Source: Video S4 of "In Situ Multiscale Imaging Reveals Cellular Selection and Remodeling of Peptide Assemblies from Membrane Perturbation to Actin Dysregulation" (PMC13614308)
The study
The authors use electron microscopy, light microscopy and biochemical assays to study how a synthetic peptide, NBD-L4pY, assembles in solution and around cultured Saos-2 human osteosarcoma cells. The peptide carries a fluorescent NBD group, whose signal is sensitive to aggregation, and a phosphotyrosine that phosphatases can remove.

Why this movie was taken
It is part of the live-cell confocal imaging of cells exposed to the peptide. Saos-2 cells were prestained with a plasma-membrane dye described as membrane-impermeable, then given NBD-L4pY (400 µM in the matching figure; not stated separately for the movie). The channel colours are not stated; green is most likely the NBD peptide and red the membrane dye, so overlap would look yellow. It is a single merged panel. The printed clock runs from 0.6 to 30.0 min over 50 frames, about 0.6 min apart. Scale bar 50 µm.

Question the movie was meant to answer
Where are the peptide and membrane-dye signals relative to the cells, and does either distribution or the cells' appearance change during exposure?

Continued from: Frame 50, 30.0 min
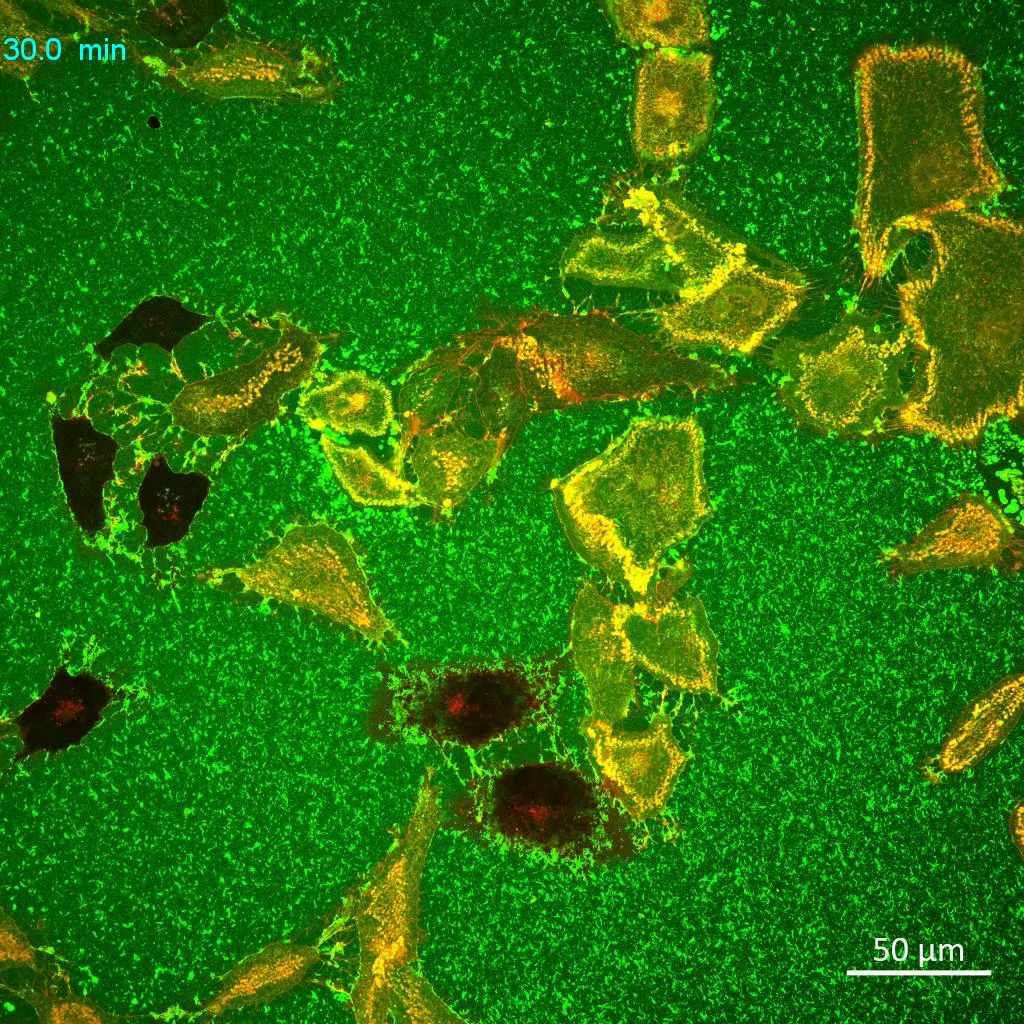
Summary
Saos-2 cells met a peptide already clumped in the medium, and most lost the ability to exclude it within 30 min. From other work, this line carries abundant membrane alkaline phosphatase (PMC9709777), which probably makes the peptide less charged and stickier at the membrane; the movie does not measure this. At 0.6 min cell interiors were dark. By 4.8 min peptide overlapped the membrane dye at many contacts, and cells of the loose ring were drawing apart. Filling began at about 5.4–6 min in one cell, was clear in three by 9 min, and by 17.4 min involved most cells on the right and others at the lower edge. The triangular cell filled gradually over about 12–22 min, and the central spindle and wedge from about 20 min. Peptide spread through whole cells without a visible preceding rise in vesicles, favouring membrane leakage over endocytosis. The lower small cell and the polygonal cell exceeded the haze outside, the latter holding near 1.5 times it until focus sank, suggesting internal binding or assembly. From about 22 min, as the view sank, peptide–dye beads appeared beneath cells. At 30 min leaky cells remained spread and attached, while several others still excluded peptide.

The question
The movie answers partly. If the assumed channel identities are right, peptide starts outside the cells and membrane dye at contacts, processes and small internal spots (0.6 min). Peptide then joins the dye at contacts and fills individual cells (9.0, 17.4 and 21.6 min), while dye-channel signal also rises inside. At 30.0 min both overlap in basal beads and marginal bands. Appearance changes too: the ring cells retract from one another by up to about 20 µm, leaving fibres, and the polygonal cell becomes mottled and vacuolated. Leaky cells do not collapse. Focus shifts obscure other edge changes and deposit growth. Without untreated, phosphatase-inhibited or viability controls, the movie cannot establish enzyme dependence, cause of leakage or retraction, or death.

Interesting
First, susceptibility differs sharply between cells. The fringed pair, three ring cells and a solitary cell stay dark or nearly so at 30 min, although the fringed pair carries a dense peptide mesh. Membrane composition, repair or phosphatase level could explain this. Confidence in the difference is high, in the cause low. Phosphatase staining, inhibitors and an independent permeability dye would test it.

Second, peptide–dye beads line the undersides of leaky cells and a few lie beneath dark ones, perhaps in membrane pockets between adhesions or in the cortex between actin bundles. A basal location is likely, active dye clustering uncertain. Fixed-plane TIRF with paxillin and actin markers, plus electron microscopy, could resolve it.

Third, ring cells withdraw while their interiors still exclude peptide, so contact loss need not follow leakage. Surface-bound peptide might disturb adhesion or the cytoskeleton, but ordinary motility or imaging stress could also do this. Confidence in the retraction is fairly high, in its cause low. Untreated cells imaged alike, with actin and adhesion markers, would separate these.

